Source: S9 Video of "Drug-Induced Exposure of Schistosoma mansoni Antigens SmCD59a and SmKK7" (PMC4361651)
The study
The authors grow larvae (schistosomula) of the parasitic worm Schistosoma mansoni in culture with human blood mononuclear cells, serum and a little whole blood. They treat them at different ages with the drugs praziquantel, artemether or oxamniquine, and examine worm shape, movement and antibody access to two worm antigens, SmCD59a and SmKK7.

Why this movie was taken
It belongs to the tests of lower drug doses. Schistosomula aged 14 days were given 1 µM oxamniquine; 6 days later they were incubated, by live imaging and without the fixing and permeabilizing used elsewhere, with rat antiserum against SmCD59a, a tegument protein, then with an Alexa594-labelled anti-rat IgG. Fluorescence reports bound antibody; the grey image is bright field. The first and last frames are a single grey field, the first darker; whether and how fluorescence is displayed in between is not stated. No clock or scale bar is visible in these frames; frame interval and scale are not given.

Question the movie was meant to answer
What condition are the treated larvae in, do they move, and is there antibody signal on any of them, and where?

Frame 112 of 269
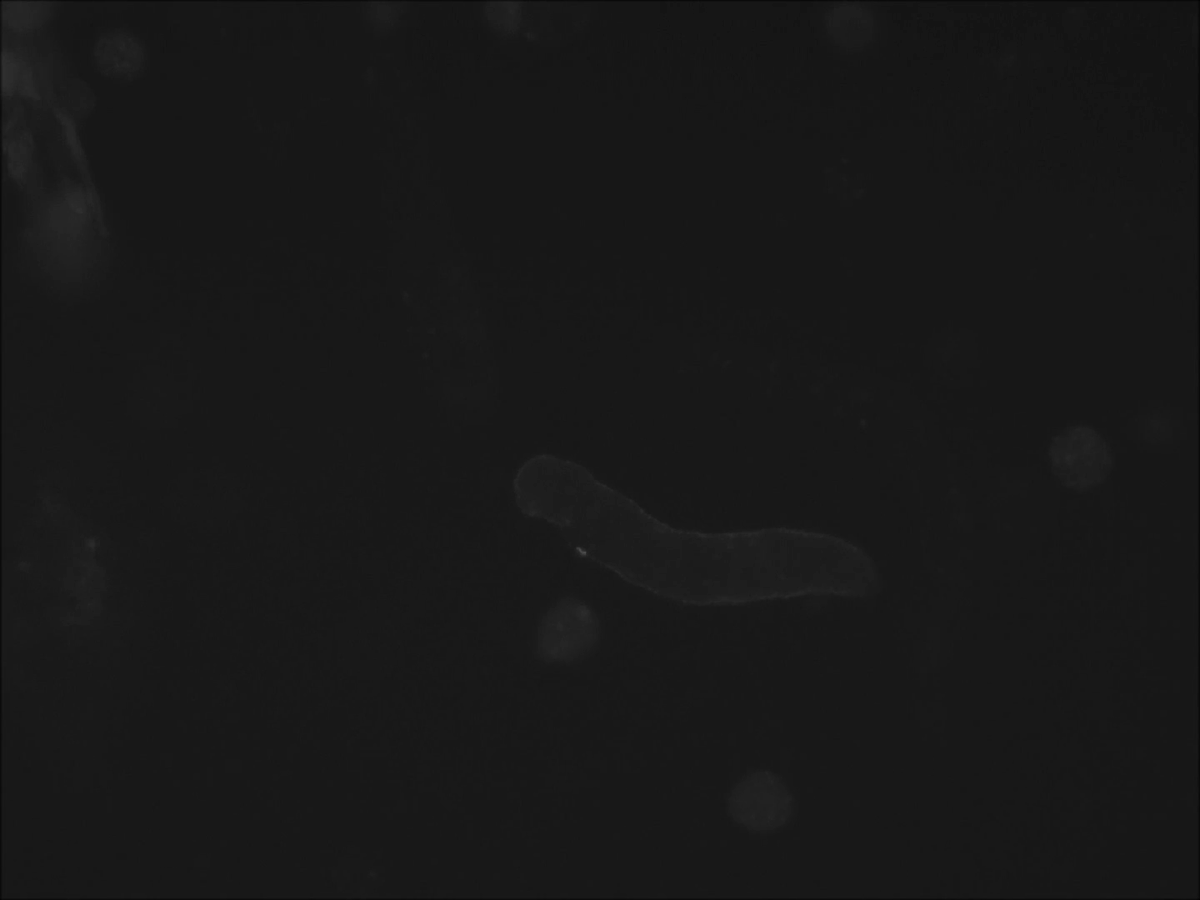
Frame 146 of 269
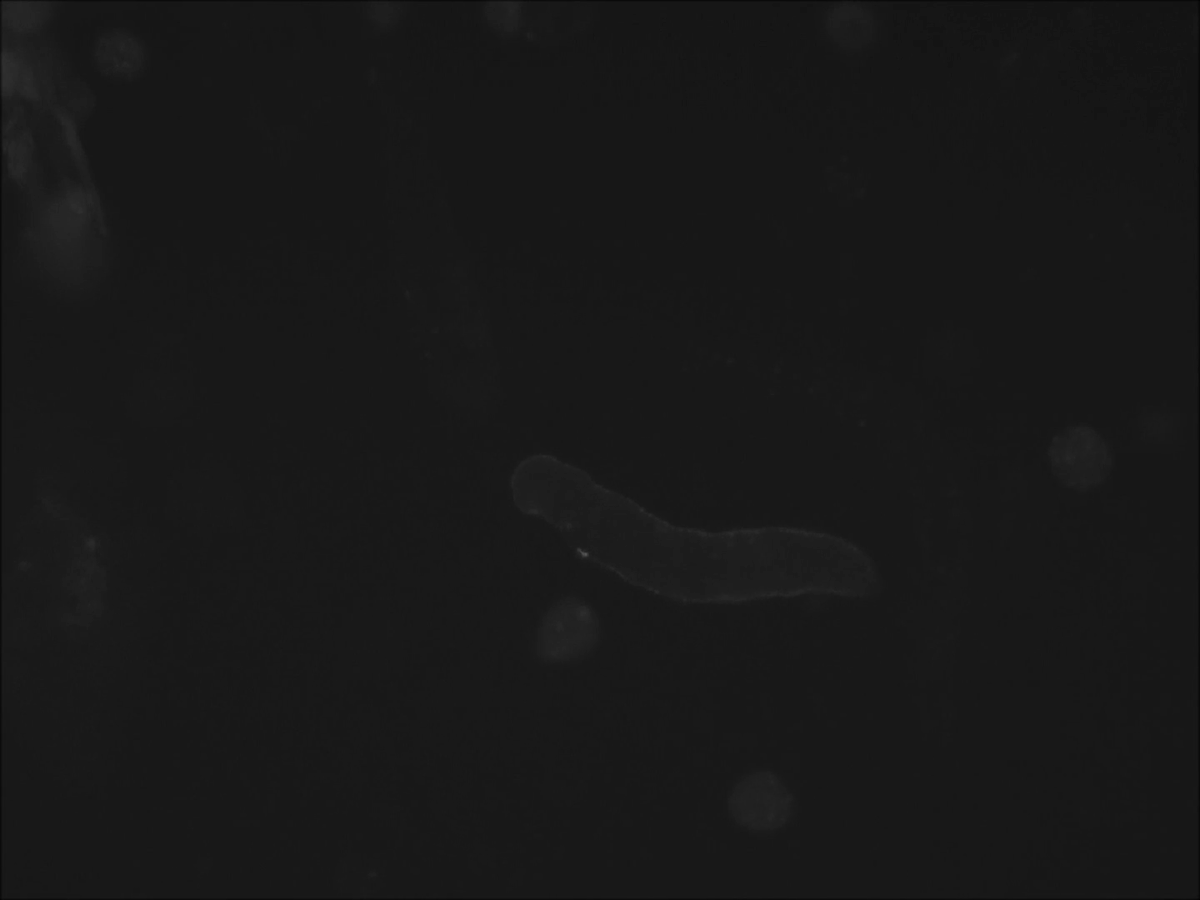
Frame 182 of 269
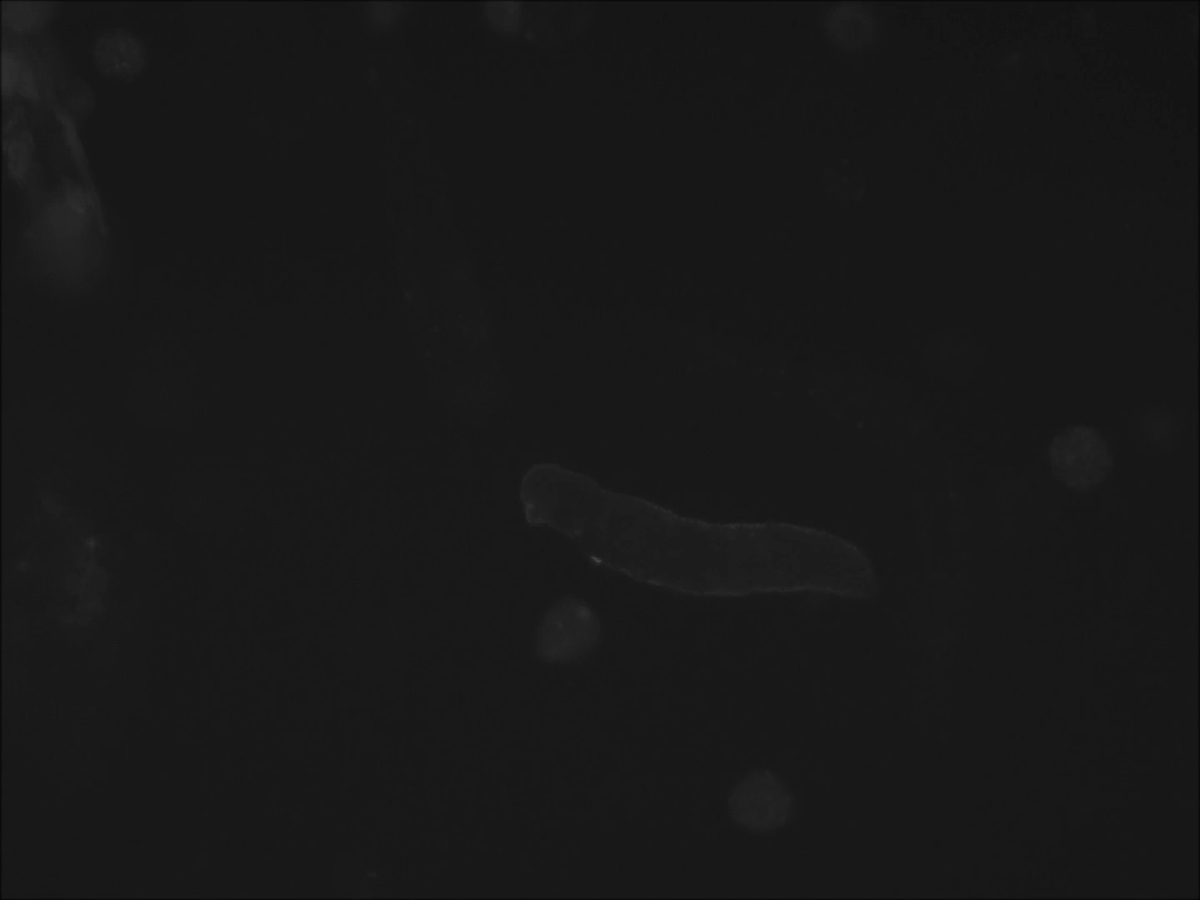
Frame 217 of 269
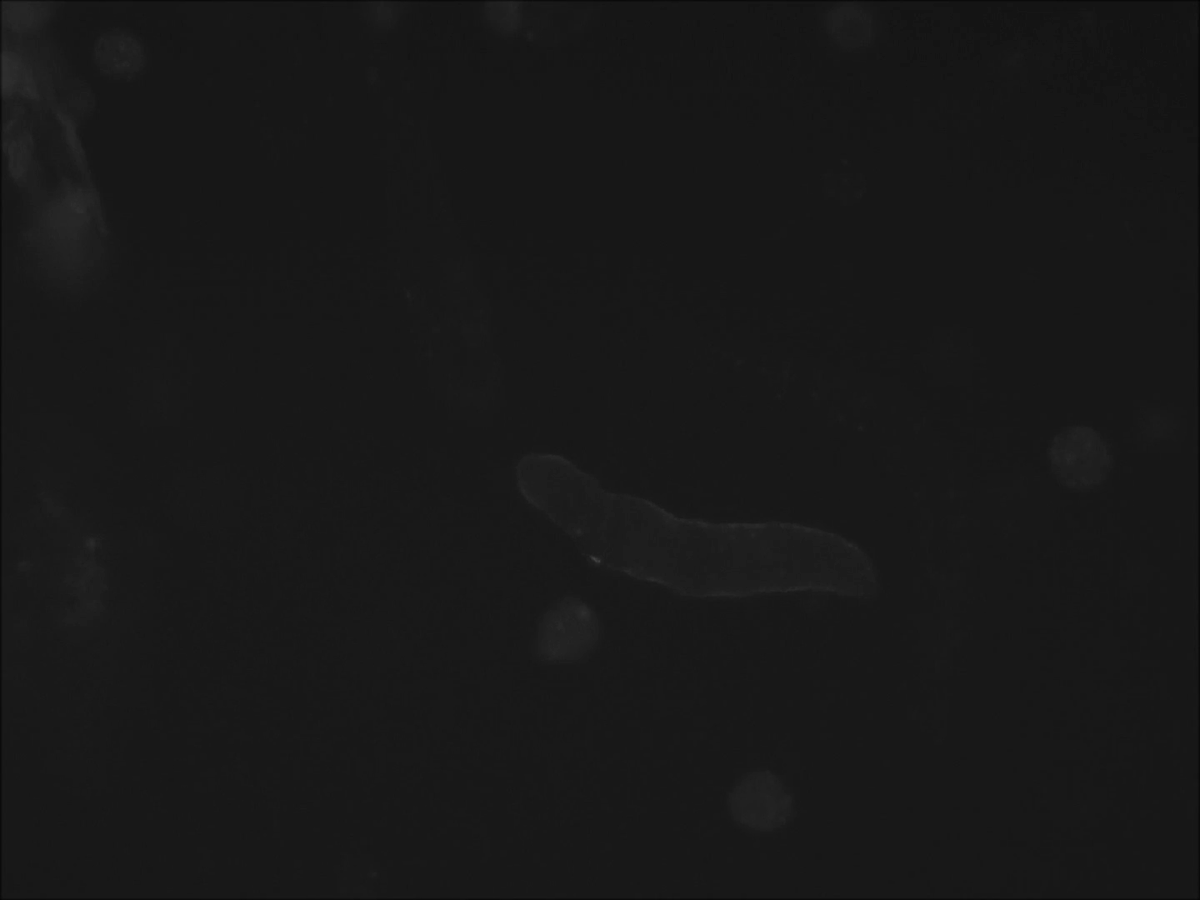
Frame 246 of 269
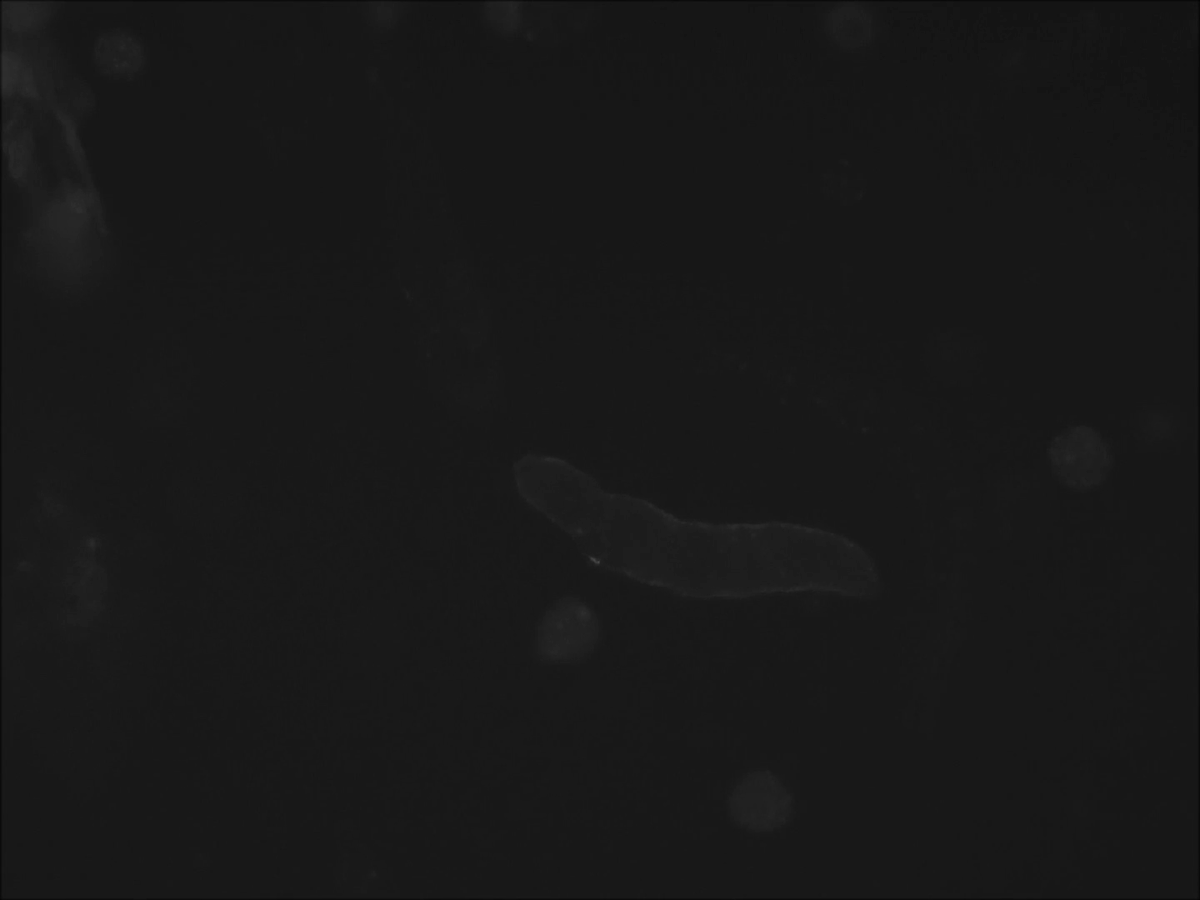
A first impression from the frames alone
Surface antigen is exposed on a worm that still contracts and re-extends. The labelled larva extends, withdraws its blunt end in one step by frame 175, then re-extends and bends by 217, while leukocytes stay fixed. The rim stays thin and the interior does not fill. Antigen access therefore does not require death or gross rupture in this worm. Inference: at a low dose, loss of surface concealment may come before loss of motility, leaving a living worm that antibody could target.

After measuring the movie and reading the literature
Antibody-coated drug-treated worm larva still moves
One of seven blood-fluke larvae in view, all treated with a low dose of oxamniquine, glows around its edge in an antibody test while it still shortens, stretches and bends, which the source paper already reports and cites this movie for.

What the movie cannot test comes first: it has no normal-serum control on live larvae at this dose, no viability dye and no follow-up. So the identity of the bound antigen, the role of the drug in this worm, and the order of exposure and motility loss are all untested.

What is seen is real. One of seven larvae carries a continuous fluorescent rim, and it moves. Its outline lengthens until about frame 123, withdraws its blunt end between 174 and 175, re-extends by 189-196 and bends by 217. The withdrawal shortens the fitted axis by 10.4 px, where other steps have an SD of 0.63 px; a bright spot on the rim shifts 9 px with it, while a leukocyte beside it never steps more than 0.45 px in x. The movement is about 5% of body length, on an unknown time scale.

The rim stays about 8.5 grey levels above background and the deep interior about 4.5, without trend. Widefield haze could supply the interior, so this does not prove an intact tegument. Of the other six larvae, five are near background; a dark, immobile one at the left edge has patchy signal. At least three larvae without a rim also move in bright field. Against specificity, three leukocytes are as bright as the worm or brighter, and a fibre-like structure is brighter still.

The published controls favour specific binding: untreated live larvae are negative, and positives rise from about 3% in DMSO to about 40% at 1 µM. But damaged or impaired untreated larvae also label, and this larva has no pigmented gut.

The ending is not a usable later posture. Closing frames match those just before fluorescence too closely (labelled head r=0.945; an unlabelled tail 0.847 after falling to 0.33 within the opening segment). The clip is probably edited or not in real time.

The finding is already in the source paper, whose Results say that some schistosomula surviving 1 µM oxamniquine nevertheless bound antibody, infer that they may be open to antibody attack, and cite this movie. Related work shows drug-exposed antigens on adult worms and viable schistosomula carrying complement fragments; there praziquantel, but not oxamniquine, increased complement killing of 24-hour larvae, which warns against assuming that this worm would be killed. I add numbers and a caution about frame order, not a new biological claim.

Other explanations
1. Stunted or impaired worm labelled regardless of drug: about 25%. For: no pigmented gut; the paper says damaged or impaired untreated larvae also fluoresce; about 3% of DMSO larvae are positive. Against: four other gutless larvae in the field have no such signal. 2. Nonspecific serum or secondary binding, or autofluorescence: about 25%. For: leukocytes and a fibre are as bright or brighter; fibres also glow in untreated panels (Figs 7, 8); normal serum gave faint signal on artemether-treated larvae (S2 Fig). Against: S2 oxamniquine panels with normal serum are almost dark; the rim is on one larva only. 3. Drift, focus or splice mistaken for motion: below 3%. The leukocyte is fixed within 0.5 px while the outline and its spot move. A cut at frame 175 cannot be excluded, but the worm would still have taken two postures, and there are smaller separate changes at frames 112, 119 and 189. 4. Spasm or recoil in a dying larva: about 15%. Extension, withdrawal, re-extension and bending argue against passive recoil, but moribund worms can twitch.

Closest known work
PMC4361651 (opened): same movie, same claim; nothing biological is left as new, only numbers and a caution about frame order. PMC5589257 (passages read): miltefosine or praziquantel makes adult worms bind anti-infection and anti-alkaline-phosphatase antibody, dose-dependently for miltefosine, while untreated worms show none or minimal; differs in drug and stage, and no per-worm motility with label in the passages read. PMC11588701 (passages read): schistosomula surviving complement look fully viable despite C3 deposits, and praziquantel but not oxamniquine raises complement killing of 24-h larvae; same idea of a viable worm under surface attack, different ligand and age, and evidence against assuming that oxamniquine-treated larvae are easier to kill. PMC10691730 (word search only; cites the source paper): nanomicelle-delivered antibody to concealed antigens. PMC3628383 (listing only): vaccine plus subcurative praziquantel.

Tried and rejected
Stage drift: rejected by the fixed leukocyte. Progressive filling or bleaching: rejected, profile flat. Saturation: maximum 90 of 255 in the worm region of the sampled frames. All larvae glowing equally: rejected; but my earlier statement that all other larvae are at most 1 level above background was wrong, since the dark left-edge larva reads 2.0 with patches to 7.9. Closing bright field as a later posture: rejected, it matches the pre-fluorescence bright field too closely. Motion measure checked on controls: 99th-percentile change 78-143 in S1 (DMSO) against 5.5-8.3 in S4 (10 µM oxamniquine); S4 was sampled every second frame and contrast differs, so this only shows that moving and immobile fields separate.

